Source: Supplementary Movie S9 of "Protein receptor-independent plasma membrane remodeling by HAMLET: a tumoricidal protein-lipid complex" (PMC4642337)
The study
The authors add HAMLET, a complex of partially unfolded human alpha-lactalbumin and oleic acid, to lipid vesicles, tumour cells and healthy primary airway cells, and examine how their membranes respond.

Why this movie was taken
It is the live-cell part of the work on tumour cells. The cells are A549 human lung carcinoma cells, allowed to adhere partially to a glass cover slip for 10 min at room temperature and then treated with HAMLET (35 µM). Imaging is by transmitted light on an LSM 510 META confocal microscope with a 40x oil objective; the image is greyscale, with no fluorescent marker. There is one panel between black side bars. The first frame shows many cells in a wide view; the last shows fewer cells, larger, with a scale bar of unprinted length. Whether these are different fields or a zoom, and whether the wide view is before or after treatment, is not stated. No clock is printed and the frame interval is not given.

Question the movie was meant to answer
Do the shape and surface of the tumour cells change after HAMLET is added, and if so how, when and in how many cells?

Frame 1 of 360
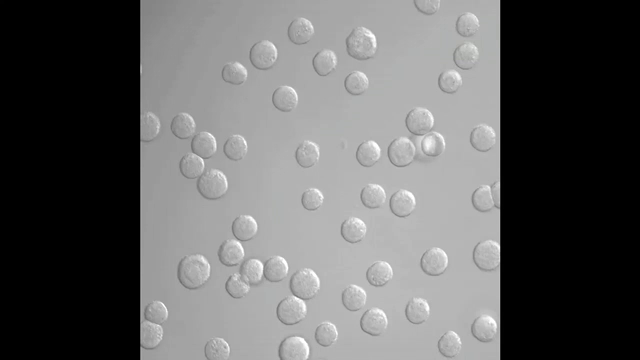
These are A549 lung carcinoma cells, epithelial tumour cells that normally grip a surface through integrins and flatten as actin pushes out lamellipodia. Ten minutes at room temperature is too short for much of that, so nearly every one of the fifty or so cells is still a separate ball or touches only a few neighbours, with no spread edge. In a rounded cell, the contractile actin cortex beneath the plasma membrane balances internal pressure, and spare membrane is usually stored in microvilli and small folds. The fine granular relief on most cells probably reflects that store plus organelles beneath, which unlabelled transmitted light cannot separate.

HAMLET tests this membrane–cortex unit. It is known from other work to bind lipid membranes and make them leak [PMC2826418], and to kill many tumour cell types. If it loosens membrane from cortex or alters ion and water balance, blebs or swelling could follow.

For now the cells look largely intact: outlines are continuous and mostly smooth, with no obvious large blebs. A few are slightly uneven. One in a cluster looks smooth and clear inside, but a blurred halo beside it suggests that a loose cell still lies above it and distorts its image. Whether HAMLET is already present is not stated, so this serves only as a provisional baseline.

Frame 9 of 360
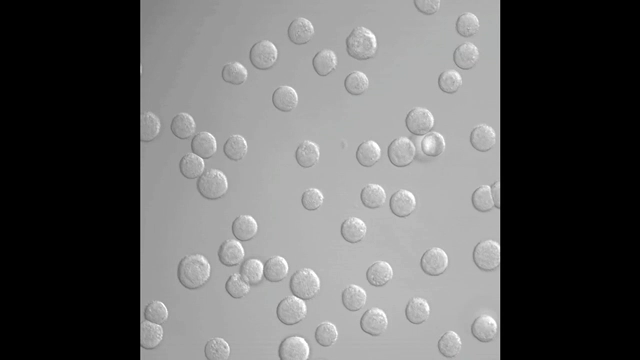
The A549 cells have had no time to do anything here: every outline, contact and internal granule is the same because one recorded image is being held on screen. Their unchanged state therefore says nothing about how stable the cortex is, how firmly they grip the glass, or whether HAMLET has been added, and the first image remains the only baseline so far.

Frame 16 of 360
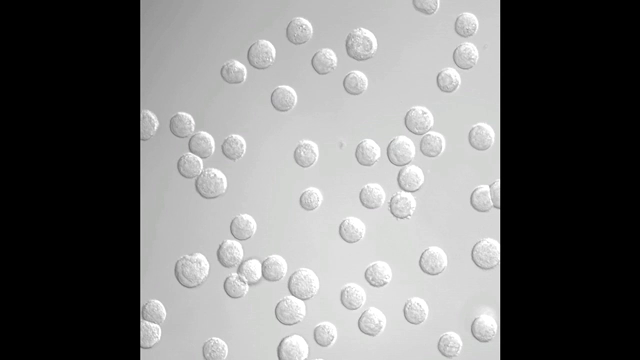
One A549 cell has begun forming many small surface blebs: the right-hand cell of a central pair, smooth-edged before, now carries a ring of tiny rounded projections while keeping its diameter. A bleb forms where membrane detaches from the cortex, or the cortex tears, and internal pressure pushes cytoplasm out. Many at once suggest weakened attachment around the whole cell, not one local rupture. HAMLET inserting into the membrane could do this, but rounded cells also bleb spontaneously and one cell among about fifty proves little.

Most neighbours stay smooth. A few show slight edge roughness, and a large cell in the lower left has gained a shallow notch. Coarser interiors are not safe evidence, because brightness and focus changed too, perhaps at a break when HAMLET was added.

The clear cell in the cluster now looks ordinary, and a new cell sits just below the cluster, touching the blebbing one. The loose cell that lay above has probably settled there.

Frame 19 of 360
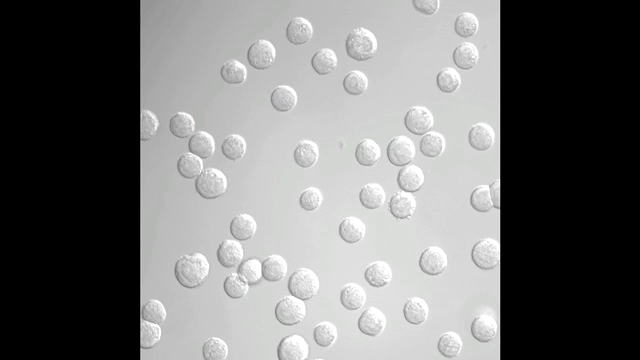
The A549 cells show no new behaviour because this is the same recorded image, still held on screen. The blebbing cell of the central pair, the roughness on a few neighbours and all contacts are therefore unchanged by default, and nothing can be read about whether the blebs are growing, stalling or being pulled back.

The comparison to make, once a new image comes, is with ordinary blebbing. In other cells a bleb stops expanding after about 10–30 seconds, then a new cortex assembles beneath its membrane and retracts it over one to two minutes [PMC4632591]. Blebs that only persist or enlarge from image to image would suggest that this repair is failing, provided the images are more than a minute or two apart.

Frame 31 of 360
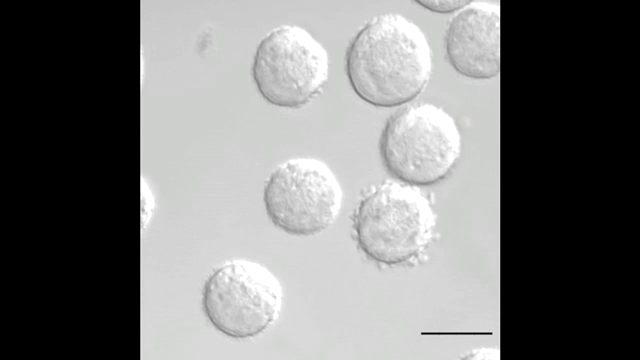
The blebbing A549 cell is still covered in surface protrusions, now seen to be tiny rounded buds, some in grape-like clusters, around nearly its whole rim. This is a closer view of the same central group. Spacing and cell diameters scale up together, about threefold, so the cells have not swollen. The buds look slightly more numerous, but finer resolution could explain that.

Many small buds on a cell of normal size suggest that membrane attachment to the cortex has weakened at scattered points, while enough cortex survives to keep the body round. Large blebs would need wider detachment. HAMLET inserted in the membrane could do this, but so could ordinary cortical instability.

The neighbours carry a finer, shorter fringe, probably microvilli or small folds. "Smooth" in my earlier notes therefore partly reflected low magnification, and this fringe cannot be counted as new. Only one cell in this group blebs conspicuously, so the response, if it is one, is uneven. The close view now gives a better baseline for each cell.

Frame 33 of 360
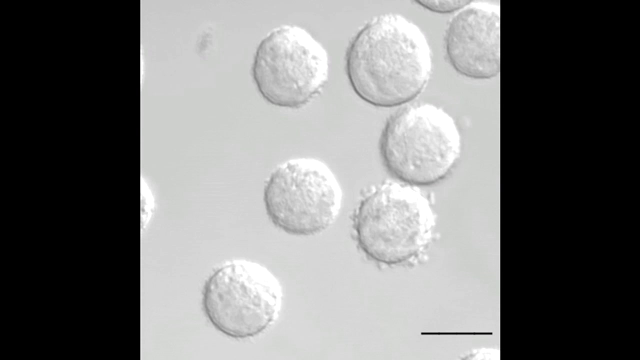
The A549 cells do not change here, because the close view is one recorded image held on screen: even the fine granules, which in living cytoplasm jostle within seconds, stay exactly in place. The blebbing cell's unchanged buds therefore say nothing about whether the cortex can rebuild beneath them, or whether membrane detachment is spreading. Blebbing is still conspicuous in only one cell of this group.

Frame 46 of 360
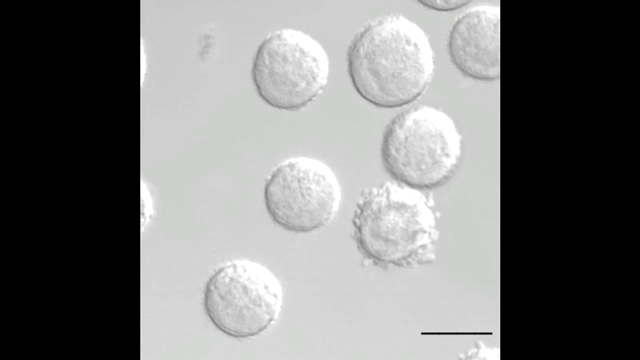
The blebbing A549 cell is becoming more disorganised at its surface. Its separate buds have crowded into a thicker, irregular collar, especially along the left and lower-right margins, and its once even face now shows coarse ridges. The rounded body stays about the same size, so this looks like more membrane leaving the cortex rather than whole-cell swelling. The buds have rearranged but show no clear net retraction, so cortical repair is probably not keeping pace with new detachment.

A second cell, only partly in view at the lower-right edge, now carries distinct buds where it had a short fringe, so blebbing is no longer confined to one cell. That fits a progressive effect of HAMLET with a different delay in each cell, though no untreated cells are shown for comparison.

The other cells remain round and fringed. Their granules have rearranged and several have shifted slightly in different directions, which shows that time has passed and their grip on the glass is still loose.

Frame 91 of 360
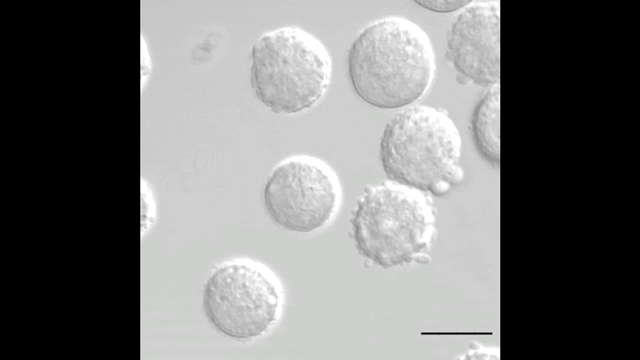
Blebbing is now spreading through the A549 cells, each on its own schedule and in its own form. The first blebber's upper partner pushes out two large, smooth, nearly granule-free blebs on its lower-right side. They appear between one image and the next and then enlarge, as expected if membrane detaches over a broad patch and cytosol flows in ahead of organelles. The upper-right cell roughens all over, then forms rounded blebs, while the upper-left cell becomes knobbly and slightly wider. Modest water entry could help drive this.

The first blebber now carries fewer, broader buds in a thinner collar, so my suggestion that repair was falling behind was too strong: some buds have probably merged or retracted. The large upper cell, the middle cell and the lower-left cell stay round, their fringe if anything less distinct.

This staggered spread fits progressive HAMLET action better than spontaneous blebbing in one cell, though without a control. The new right-edge cell settled from above, so its onset is unknown.

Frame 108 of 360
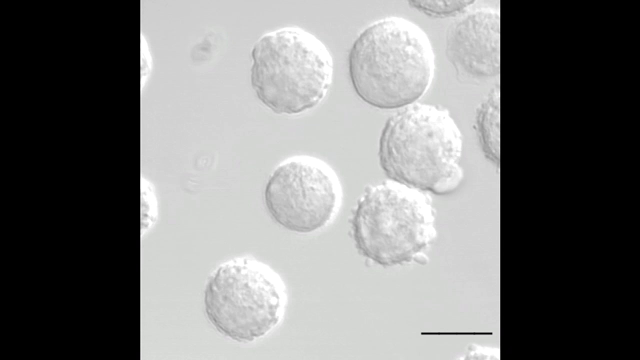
The upper-right A549 cell has moved beyond blebbing and has probably lost its membrane barrier. Its rounded blebs are gone. A thin, wavy membrane now stands off a slightly smaller, granular body, and the whole cell is much fainter in transmitted light. Escaping cytosol would lower its refractive index and deflate the blebs this way. A focus shift could contribute, but nearby cells keep their contrast, and without a dye that reports leakage, lysis remains an inference.

The first blebber's upper partner fuses or merges its two blebs into one broad, granule-free bulge, while a second contour along its left side suggests membrane lifting there too. The first blebber itself changes little.

The lower-left cell, smooth until now, becomes coarsely knobbled and slightly wider, and the right-edge and top-edge cells roughen as well. Only the large upper cell and the middle cell still look unaffected, which strengthens the case for a common cause, such as HAMLET, acting with different delays.

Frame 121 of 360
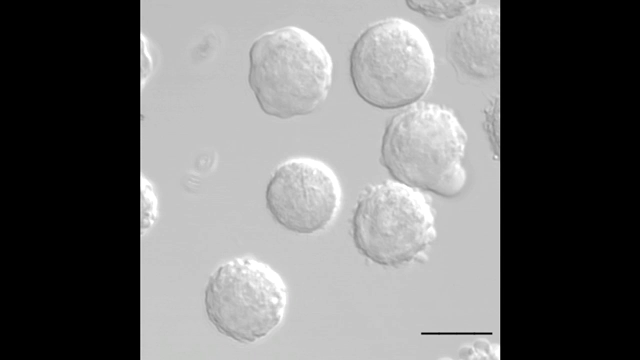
The blebbing A549 cells are now trading small knobs for broader bulges, as expected if separate patches of detached membrane join up. The upper-left cell shows this best: its fine knobs have given way to a smooth, gently lobed outline that is slightly wider and longer. Modest water entry could also be stretching spare membrane flat, although a small focus shift may soften its texture.

In the first blebber's upper partner, the bulge has become a smooth dome with a broad base, free of visible granules, and a shallow new bulge appears on the right flank. Cytosol is probably still flowing in without an effective cortex rebuilding to pull the dome back. The bottom-edge cell carries larger, grape-like blebs, while the right-edge cell is ragged with thin projections, so the forms remain varied.

The first blebber's buds are, if anything, less prominent. The upper-right cell stays faint with its loose membrane, showing no recovery and making lysis more likely. The large upper and middle cells still do not bleb clearly.

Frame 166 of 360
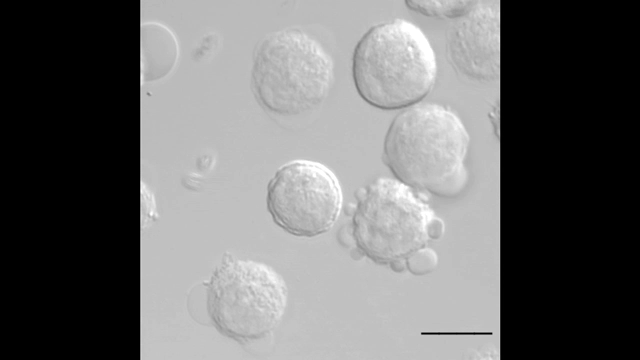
More A549 cells now pass from blebbing to probable membrane failure. The lower-left cell moves first: in one step its knobs give way to pale, granule-free blebs on two sides and its body coarsens and dims. The upper-left cell shows the order best. It inflates a broad, granule-free bleb at its lower end, and by the next recorded image has faded to a granular body inside a thin membrane shell that keeps the bleb's outline. Focus alone is unlikely, since the large upper cell keeps its contrast, so the cytosol has probably leaked out, leaving organelles, nucleus and cytoskeleton behind. These shells stay distended, so leakage need not deflate blebs, as I suggested for the upper-right cell.

The cell at the upper-left edge of view first lifts a thin membrane off its flank, then balloons it into one smooth, clear bleb that grows from about 0.6 to 0.7 of a cell diameter.

The first blebber replaces small buds with large, rounded blebs, some narrow-necked, so its apparent lull was not recovery. The middle cell finally responds: a second, scalloped contour suggests membrane lifting around much of its rim. The upper partner loses its fringe and some contrast while keeping its dome. Only the large upper cell still lacks clear blebs, so susceptibility to HAMLET, if that is the cause, differs mainly in delay.

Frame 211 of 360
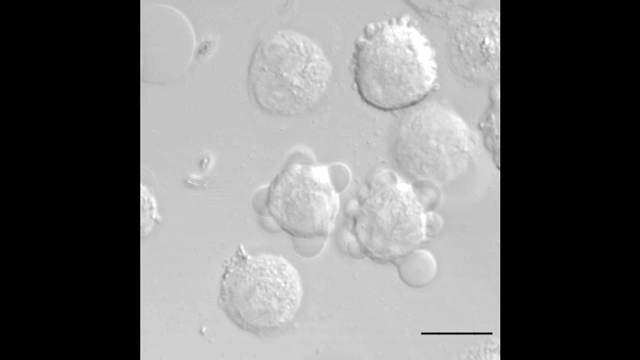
Every A549 cell wholly in view has now blebbed or probably lost its barrier. The large upper cell, the last holdout, first raises a few small buds on its upper rim, then carries them around most of its edge. It thus repeats the first blebber's early pattern and fits a delayed response rather than resistance to HAMLET, if that is the cause.

The middle cell's scalloped contour gives way to several broad, granule-free blebs. Its compact body beneath them suggests a surviving cortex holding organelles back while cytosol flows into detached membrane. The first blebber's blebs enlarge too. The upper partner's dome spreads and dims, then the whole cell fades, as expected if cytosol leaks out, though focus may contribute.

Leaked or detached membrane goes both ways. The lower-left cell's side bleb shrinks away, while rough granules and short rods gather on its upper margin. The pale upper-left cell instead raises a new, empty dome, and the edge cell's clear bleb swells to about a whole cell diameter, its inside fading towards the medium. Water drawn in by trapped large molecules could do this.

Most of the change falls between the last two images, when the lower-left cell is also displaced by about a seventh of its width. That suggests a longer gap or a disturbance, and weak grip on the glass.

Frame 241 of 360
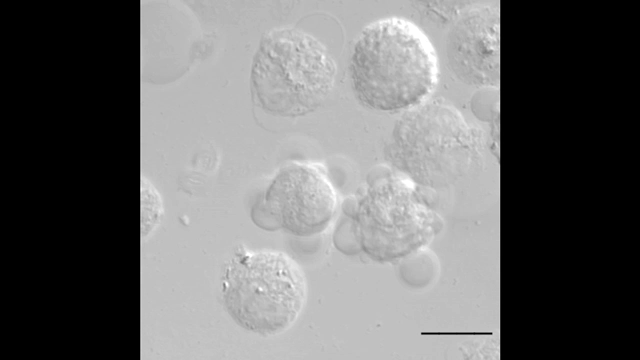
The A549 cells still divide into intact blebbers and probable ghosts. The right-edge cell abruptly inflates one broad, almost granule-free bleb, still present in the next image, consistent with membrane tearing free over a wide patch and cytosol filling it without a cortex to retract it.

The large upper cell goes the other way at first: its buds shrink to finer, more numerous bumps, so some have probably retracted or been replaced, and it keeps strong contrast. Its barrier therefore seems to hold. Its smoother rim in the latest view is not proof of recovery, because focus has moved and the knobs may lie above or below the plane.

The same focus shift dims the middle cell's upper blebs and sharpens others near it and the first blebber, so these are not reliable gains or losses. It also brings the upper-left ghost's existing dome into crisp outline, showing a complete, thin membrane balloon with no granules inside. The upper partner stays pale and granular in this plane too, making cytosol loss more likely than defocus alone.

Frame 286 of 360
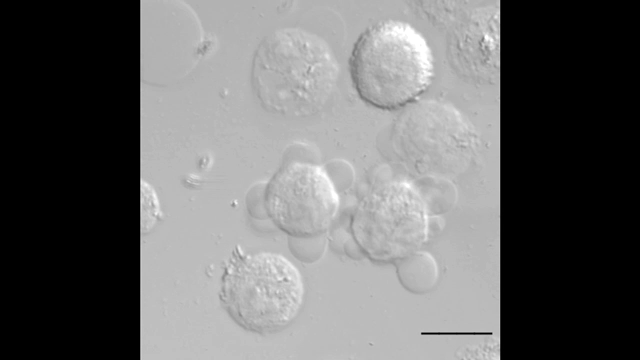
The A549 cells mostly persist in their separate states, with no sign of recovery. As focus returns to the bleb rims, the middle cell again shows several smooth, granule-free blebs around a compact body, so their earlier dimming was optical. The blebs have not been pulled back, which suggests that a contractile cortex is not rebuilding beneath them, while the body's own cortex probably still holds organelles in place.

The first blebber changes more. Its broad upper-right bleb pushes out by more than a tenth of a cell diameter beyond its position before the focus shift, so the growth is real, and the lower-right bleb keeps its neck.

Membrane also keeps moving on pale cells. The upper partner lifts a thin, clear contour off its left side, and the edge cell's ballooned bleb now exceeds a whole cell diameter. The large upper cell still has strong contrast and fine rim bumps, so it has neither recovered fully nor visibly lysed. The lower-left cell keeps its coarse granules in sharp relief, making its lysis less certain than I implied. The right-edge cell leaves view, so its bleb's fate is unknown.

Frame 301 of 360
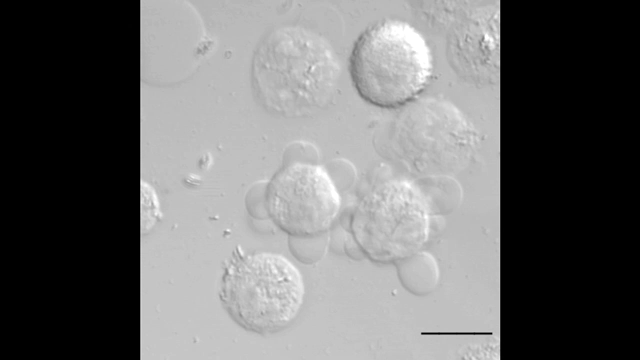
The surviving A549 blebbers are now changing slowly, by creeping bleb growth rather than new eruptions. The first blebber's broad upper-right bleb widens a little further and pales towards the contrast of the medium, while its necked lower-right bleb lengthens slightly. The middle cell's upper-right bleb also grows a little and fades. Water may be entering and diluting the cytosol, or small molecules may be leaking out, though focus could account for some of the paling. Both granular bodies keep their size and their organelles stay out of the blebs, so the inner cortex probably still acts as a sieve.

The upper partner's membrane stands further off its left side even though the cell is already pale. A leaky shell can therefore apparently still expand, perhaps because trapped large molecules draw in water.

The large upper cell keeps its contrast and its rim bumps become finer, without blebbing anew. Its barrier still seems intact, but the lost relief could be either retraction or membrane being stretched flat.

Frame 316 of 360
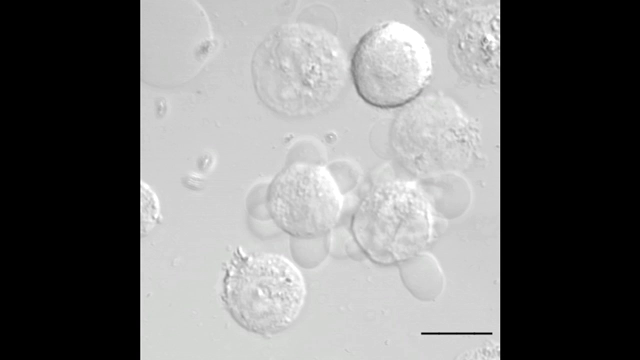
Water is probably still entering the blebbing A549 cells faster than they can expel it. The first blebber's upper-right bleb moves out by about another tenth of a cell diameter, its necked lower-right bleb stretches into a longer oval, and the middle cell's top and bottom blebs also extend slightly. None of these blebs is pulled back, as expected where no contractile cortex rebuilds. Both bodies now look marginally wider, so their inner cortex may be yielding a little, although a focus and brightness change limits that reading.

The probable ghosts remodel too. The upper-left cell's outer membrane becomes a smooth, round envelope about a tenth wider than before, with a clear zone between it and the granular contents, while its upper dome narrows. Membrane and fluid are probably passing from the dome into the body envelope as the last cortical attachments give way. The upper partner's lifted membrane is now a clear, empty dome, and the thin balloon of the edge cell in the corner reaches about 1.3 cell diameters. Trapped large molecules drawing in water remains a plausible cause.

The large upper cell loses nearly all its rim bumps without widening; if anything it is slightly narrower than at first, and its contrast stays strong. This favours bump retraction, or a focus effect, over membrane stretched flat by swelling.

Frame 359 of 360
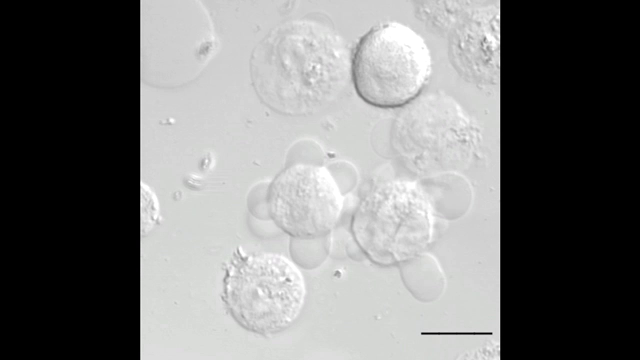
The A549 cells end close to a standstill, with failed membranes persisting rather than healing. The first blebber's upper-right and lower-right blebs gain only a sliver, and both bodies keep their size. The middle cell's blebs now have sharper rims at the same positions, so their earlier growth was real and has stopped. Inflow has probably nearly balanced membrane tension, or the osmotic drive is spent.

The upper-left ghost still remodels: its top dome sinks to a low cap while its pale body broadens slightly further. Fluid and membrane are probably still passing from the dome into the body envelope, although focus could exaggerate this.

The large upper cell's fine rim bumps are visible again, so their apparent loss was probably optical, and its strong contrast suggests an intact barrier. It ends about 5–10% narrower than it began, which points to a small loss of water rather than swelling, if focus is not the cause.

Over the movie, every cell wholly in view changed its surface, with staggered delays and several outcomes. None visibly recovered or spread. That fits HAMLET action, but no untreated control is shown.

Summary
A rounded A549 cell keeps its shape because a contractile actin cortex, anchored to the plasma membrane, resists internal pressure. Where anchorage or cortex fails, membrane bulges into blebs. The movie is a series of 24 still images, nearly all held for 15 frames, so frame numbers give order but not duration.

The cells begin round and mostly smooth (1). One of about fifty carries many small buds by 16, and a threefold closer view resolves them at 31. Its disorder grows by 46, and blebbing appears in neighbours at different times (76–121). Small buds often give way to broad, granule-free blebs, probably as detached patches merge and water enters. The upper-right cell fades by 106, the upper-left by 151 and the upper partner by 211, leaving granular bodies in thin membrane, as expected if cytosol leaks out. The middle cell and first blebber instead keep compact bodies beneath large blebs. The large upper cell buds last (196–211), yet keeps strong contrast and ends slightly narrower. Large blebs go on growing until 316, then nearly stop, and by 359 no cell has clearly recovered or spread.

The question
The movie answers partly. Shape and surface clearly change: from near-smooth balls (1, 31), through small buds (16–46) and broad blebs (76–211), to persistent large blebs or pale probable ghosts (241–359). All six cells wholly in the close view changed by 211, at different times and to different degrees. Two of the six, plus the partly visible upper-right cell, probably lysed; the lower-left cell's lysis is uncertain.

The movie cannot show how long this took, as the time between images is not given and may vary, and the moment of HAMLET addition is unmarked. In other work, HAMLET-treated tumour cells rounded and blebbed by three hours and lost membrane integrity by six [PMC2826418], the same order as here. With no untreated control or leakage dye, this movie supports HAMLET as the cause without proving it. Nor can it separate direct membrane damage from signalling: blocking p38 kinase prevents HAMLET-induced blebbing in carcinoma cells [PMC3591364]. Six cells cannot give a population rate.

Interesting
First, visible granules stay out of the large blebs while the middle cell and first blebber keep compact bodies (211–359). A surviving cortex may act as a sieve behind detached membrane. I am fairly confident of the exclusion, less of the cause. Imaging actin, ezrin and a membrane marker together would test it.

Second, membrane can go on expanding around pale or nearly empty spaces. The cell at the upper-left edge lifts its membrane (121–136), then balloons it from about 0.6 of a cell diameter (151) to about 1.3 (356). The faded upper-left cell raises an empty dome (166–286) that later shrinks as its body envelope widens (316–359). HAMLET opens a non-selective cation current in tumour cells [PMC3591364], so ions and water may follow trapped large molecules while folds or internal membranes supply area. The growth is measured; the cause is a guess. Graded sizes of osmotic protectant, with a leakage dye and membrane label, would test it.

Third, neighbours respond at different times, and the largest cell responds last and most mildly, narrowing by some 5–10% instead of swelling. HAMLET uptake, repair capacity or cell-cycle stage could differ. The stagger is clear, but a link to size rests on one cell and the narrowing could be partly focus. Labelled HAMLET and cell-cycle reporters across many timed cells, with untreated controls, would test it.

